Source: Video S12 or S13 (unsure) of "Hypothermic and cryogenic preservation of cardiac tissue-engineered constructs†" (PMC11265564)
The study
The authors store engineered heart tissue for three days, either cold (4 °C) or frozen, and test its condition after rewarming. Constructs contain human iPSC-derived cardiomyocytes (90%) and human fetal cardiac fibroblasts (10%) in a gelatin methacryloyl-collagen hydrogel, supported by a hexagonal mesh of melt-electrowritten polycaprolactone fibers (side length 400 µm).

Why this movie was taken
It belongs to a set comparing cardiomyocyte ages and storage methods. It probably shows a construct made with day-21 cardiomyocytes, cultured 7 days, stored 3 days, rewarmed and cultured 3 more days (D7+3). Storage was either HypoThermosol at 4 °C (S12) or fast freezing to -150 °C (S13); which one is unsure. Single bright-field view, no fluorescent marker, construct on a warm plate at 37 °C. The methods state twenty-second videos; no clock or scale bar.

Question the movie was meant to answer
Is there contraction in the construct at this time, and if so, where, how regular and how coordinated is it?

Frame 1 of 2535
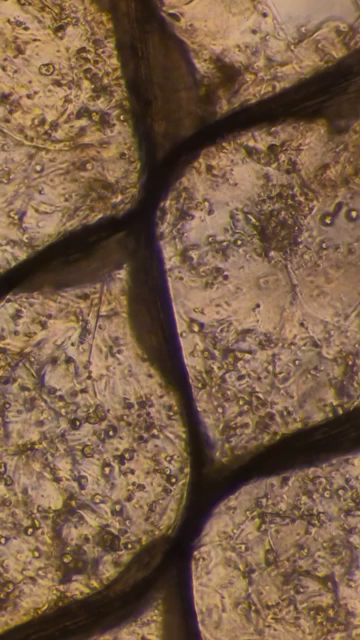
This is engineered heart tissue: iPSC-derived cardiomyocytes, with a minority of cardiac fibroblasts, held in a gelatin methacryloyl-collagen gel and braced by polycaprolactone struts, the dense walls that divide it into compartments. In working cardiac tissue, a pacemaking cell depolarizes, current passes to its neighbours through gap junctions, calcium rises in each cell, and sarcomeres shorten. Cells joined into a network therefore pull together, and the gel transmits their force to the struts, which resist and recoil. Cold or frozen storage threatens each step through membrane damage, lost ATP and calcium overload, broken junctions and cell death. The movie asks how much of this chain works after three days of storage and probably three of recovery.

The cells are unevenly distributed. Most compartments hold many small rounded cells among elongated, spread ones, while one contains a compact cell cluster bordered by sparsely populated gel. Spread cells imply adhesion to the matrix, though they could be largely fibroblasts; rounded ones may be dead, injured or simply unspread, and without a viability marker I cannot tell. The cluster, where cells touch closely, is a plausible site for coupled beating, but a single frame cannot show contraction, so function remains open.

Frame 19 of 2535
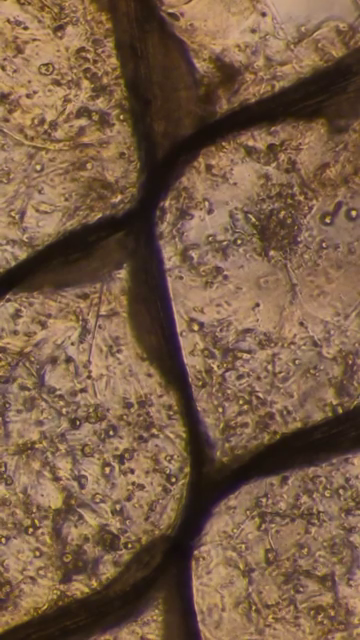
The tissue is finishing a beat as the movie opens. Over roughly the first 15 frames the cells beside the lower strut junction slide back to their resting places, and the whole field, struts included, settles by about half a micrometre (taking the strut between the two junctions as the nominal 400 µm). By frame 19 both movements have stopped.

This is what relaxation should look like: calcium returns to the store or leaves the cell, cross-bridges detach, and stretched gel and mesh pull the cells back out. None of those steps is measured here; only the return is. It does show that something in this construct could shorten and let go again. The local slide fits relaxing cardiomyocytes or gel tied to them. The field-wide settling could be the construct being released by contracting tissue elsewhere, though a movement of the stage or camera could also shift everything together.

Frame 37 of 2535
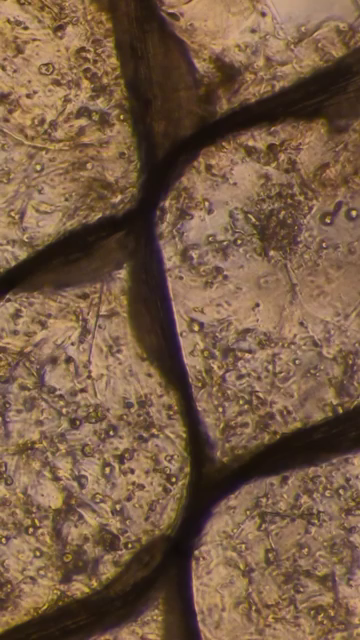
The tissue is now at rest between beats. Cells beside the lower strut junction stay where they came to rest, the compact cluster keeps its shape, and the central strut holds its curve. Some rounded cells look slightly crisper without changing position, which is more likely image processing than shortening.

In a resting cardiomyocyte cytosolic calcium is low and few cross-bridges are attached, so gel and struts set the cells' positions. Pacemaking cells meanwhile depolarize slowly toward threshold, though nothing here reports voltage. The clear pause after a relaxation means that the cells have fully let go rather than staying partly contracted, as sustained calcium overload could make them do. At real speed over twenty seconds this stillness lasts about 0.14 s; at 60 frames per second it would be 0.3 s. One pause cannot give a rate, and it says nothing about how many cells took part in the last beat.

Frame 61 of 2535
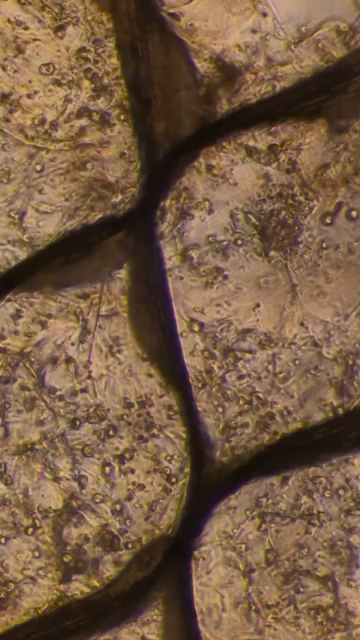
The cells beside the lower strut junction contract. They leave rest at about frame 40 and are fully displaced at about frames 56 to 61. Elongated cells and the gel around them are drawn toward the dark clump against the strut, while cells tucked close to the strut below it move up to meet them. The largest shifts are about 2 to 3 µm, if the strut between junctions is the nominal 400 µm.

Movement from different sides toward one place is what shortening cells produce, and a drifting stage could not. The crisper, darker look of some rounded cells is part of this twitch, as they shift or tilt with it. Calcium-triggered sarcomere shortening is the natural cause, but is not measured. Which cells generate the force is unclear, because gel would drag passive cells and fibroblasts along. The whole field, with its struts and the compact cluster, also begins to shift, on a slightly later course.

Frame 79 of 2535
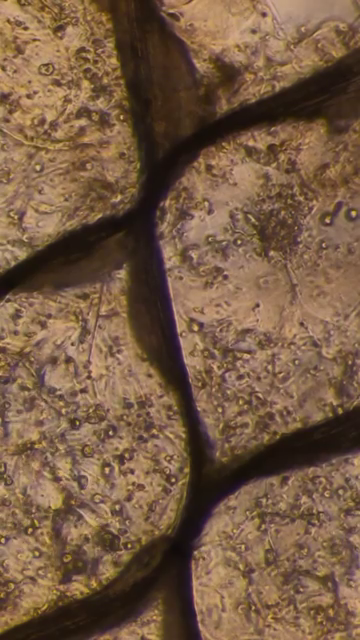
The contracted cells beside the lower strut junction relax, and by about frame 76 they are back at their resting places. Their twitch has taken roughly 35 frames, with shortening and return similarly quick: about 0.3 s at real speed over twenty seconds, or 0.6 s at 60 frames per second.

The rest of the construct is on a different schedule. The whole field, including the struts and the compact cluster, reaches its furthest shift only at about frames 66 to 76, as the local cells are letting go, and has just begun to return. It moves almost as one stiff piece by about 1 µm, sideways first and then along the struts. Contracting tissue outside the view could pull the flexible mesh in this way; a disturbed stage or camera is the alternative. The mismatch in timing means that the local twitch is not simply this larger movement seen close up.

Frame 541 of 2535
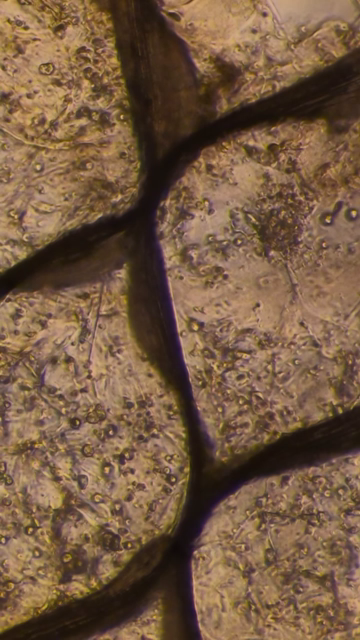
The tissue beats steadily, with two separate rhythms. Since the last note the cells beside the lower strut junction have contracted seven times, about every 66 frames, and the whole field with its struts has swung six times, about every 79 frames. The slower swing arrives later in the local cycle each time; they peak together at about frame 461 and are already apart again by frame 541.

Two clocks that slide past each other are not entrained. If the field-wide swing comes from contracting tissue elsewhere in the construct, the local group has its own pacemaking cells, and neither current through gap junctions nor the pull of the swing is enough to capture it. In other work, gap junctions in iPSC-derived cardiomyocytes are sparse and poorly organized (PMC9031673), which could leave such islands. Both movements return fully to baseline, so resting tension shows no build-up. At real speed over twenty seconds the rhythms would be about 114 and 97 per minute; at 60 frames per second, half as fast.

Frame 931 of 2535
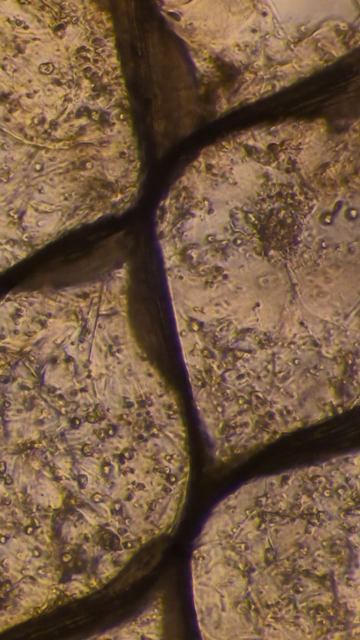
The two rhythms continue unchanged. The cells beside the lower strut junction contract six more times and the field swings five more, each at its earlier interval, with no dropped beat. Near frames 850 to 925 they come close to coinciding again, then separate, without either slowing or hurrying as they meet.

Passing without capture is informative. Weakly coupled pacemakers usually shift each other's timing when they fire close together, so the local cells probably receive little current from whatever drives the swing. Many rounded cells here appear separated by gel, and gap junctions need direct membrane contact; gel or a break in the cell network could isolate this group, though a bright-field view cannot show junctions. Mechanically the group is not isolated: it rides the field-wide swing on top of its own twitch. The compact cluster moves only with the field and shows no separate shortening.

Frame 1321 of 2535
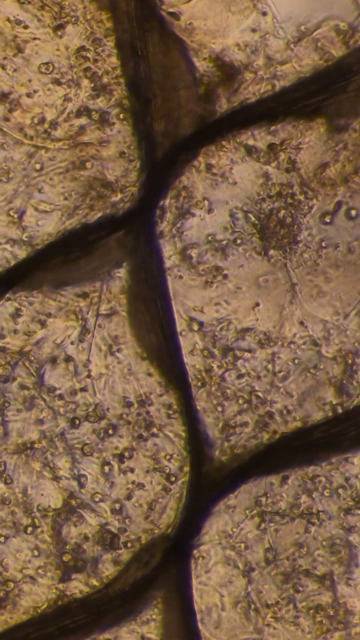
The tissue is still beating in both rhythms just past the movie's midpoint. Six local contractions and five field-wide swings have passed since the last note, and the two peak almost together at about frame 1320, where their movements add and the cells beside the lower strut junction shift furthest. This is coincidence rather than capture, because their intervals have not changed.

The elongated cells near the dark clump take part in the local twitch and return to the same resting length, so their attachments to the matrix probably hold under repeated load. Some may be fibroblasts pulled by contracting neighbours. The compact cluster looks like a good site for coupled beating, since its cells lie close together, but it is only carried with the field and adds no shortening of its own that I can resolve. Close packing therefore does not by itself mean contractility. Its cells may be non-muscle, dead, silent, or too weak to deform the gel.

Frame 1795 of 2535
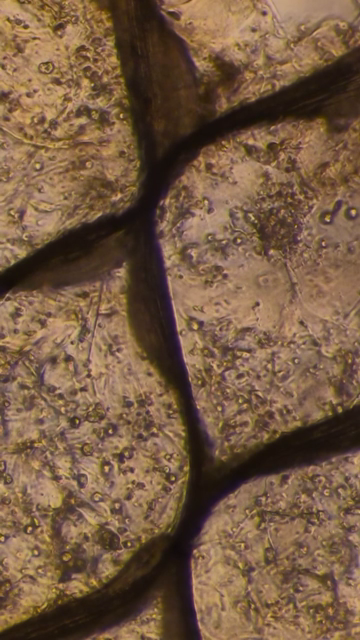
The cells beside the lower strut junction keep contracting, seven more times, while the field swings six more. Local twitch size and interval match those of the earlier stretches, so this group shows no fatigue and no gradual rise in resting tension. The contrast change in the elongated cells near the clump is part of that twitch: they and the gel around them are drawn toward the clump and released. The rhythms peak together once more at about frame 1716, then slip apart.

Repeated slippage keeps the case for two unentrained sources. Storage could have contributed: in cardiac ischaemia, connexin 43 decreases at the intercalated disks (PMC6032060), and a similar loss here could leave surviving pacemaking cells unable to recruit neighbours. That is a guess. Uneven cell seeding, gel between groups or the immaturity of the cells would look the same, and this movie has no before-storage view of the same construct.

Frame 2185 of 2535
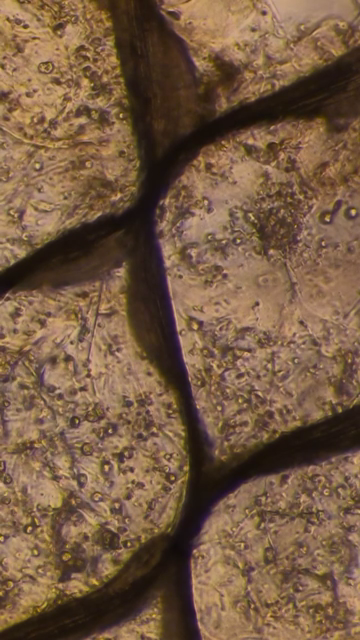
The tissue holds both rhythms, with six more local contractions and five more field-wide swings and no missed beat in either. They meet again at about frame 2186, as they do roughly every 400 to 470 frames, which is what two steady clocks of these intervals should do if neither influences the other.

Steadiness says something about the cells. To fire at an even interval this long, the pacemaking cells need stable ion gradients and calcium cycling, so those that survive in the local group are probably in reasonable metabolic health. Cardiac pacemaking slows on cooling, and no slowing appears, so the construct's temperature was probably stable during the recording. The compact cluster still exerts no pull of its own on its gel. The struts are moved with the field but do not visibly bend to the local twitch, so the force of that group is small beside the stiffness of the mesh.

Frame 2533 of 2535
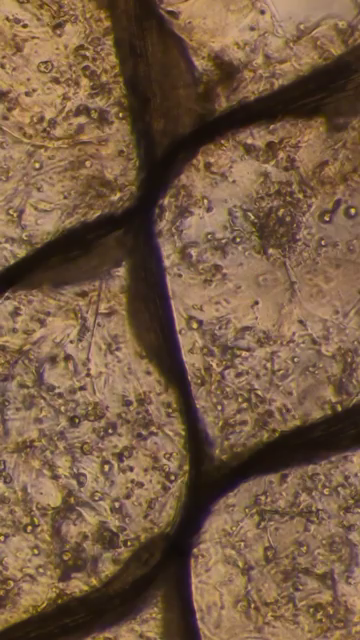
The tissue ends the movie still beating. The cells beside the lower strut junction contract five more times and the field swings four more, at unchanged intervals; both are back near rest by the last frames. The elongated cells by the clump shorten and return with the local beats, while the compact cluster and struts move only with the field. The field has also drifted slowly by about 3 µm since the start, more likely from settling of the construct or stage than from remodelling.

The construct therefore keeps excitation, shortening and relaxation working in at least one local group. What it lacks is one shared rhythm across the view, provided that the field-wide swing is tissue pulling from outside it. The weak point would then be coupling rather than excitability or relaxation. Calcium imaging over a wider field would show whether two pacemakers exist, and filming the same construct before storage would show whether storage separated them.

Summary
The tissue beats throughout the movie, in two rhythms. Cells beside the lower strut junction contract 38 times, about every 66 frames. Elongated cells and gel are drawn toward the dark clump by up to 2 to 3 µm (taking one strut as the nominal 400 µm) and fully released. Meanwhile the whole field, with its struts and compact cluster, swings almost as one piece by about 1 µm, 32 times, about every 78 frames. The rhythms slide past each other, coinciding only every 400 to 470 frames, so they are not entrained. Neither changes clearly in rate or size.

Spontaneous depolarization, calcium release and sarcomere shortening, then calcium reuptake, would produce the local twitch; none was measured. The field-wide swing is probably the pull of contracting tissue outside the view on a flexible mesh, but a periodic movement of stage or camera is not excluded. A twenty-second recording gives about 114 and 97 beats per minute; 60 frames per second gives about half.

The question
Yes, there is contraction. Where: locally in the compartment beside the lower strut junction, centred on the elongated cells and dark clump. The other compartments and the cluster mainly ride the field-wide swing and show no clear shortening of their own. Regularity: both rhythms are even, within the five-frame sampling, with no dropped beat (local intervals 60 to 70 frames, field-wide 75 to 85). Coordination: parts of the local group peak within a few frames of each other, but the group is not coordinated with the field-wide swing. Storage method and absolute rate remain uncertain; file order favours cold storage in HypoThermosol.

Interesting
1. Two steady rhythms coexist and pass without capturing each other. Surviving cells may form electrically separate islands, each with its own pacemaker. The presumed unstored control showed one dominant rhythm over most of its field, about every 68 frames. Confidence: high for two rhythms, moderate that both are tissue, low that storage caused the separation. Test: wide-field calcium imaging before and after storage, and pacing to see whether both groups follow.

2. The local twitch converges on the clump and fades within that compartment. A small contractile group may drag passive cells and fibroblasts through the gel, with too little force to bend the mesh. Confidence: good for the pattern, low for which cells pull. Test: troponin, connexin 43 and viability staining of the same cells, with traction measurement.

3. The compact cluster moves only with the field, so close packing does not ensure contractility. By contrast, the neighbouring file, which by order is the fast-frozen construct, showed no regular motion by the same measurement. Confidence: moderate for the cluster, low for comparing storage methods from single movies. Test: matched constructs filmed at a known frame rate, with several fields each.

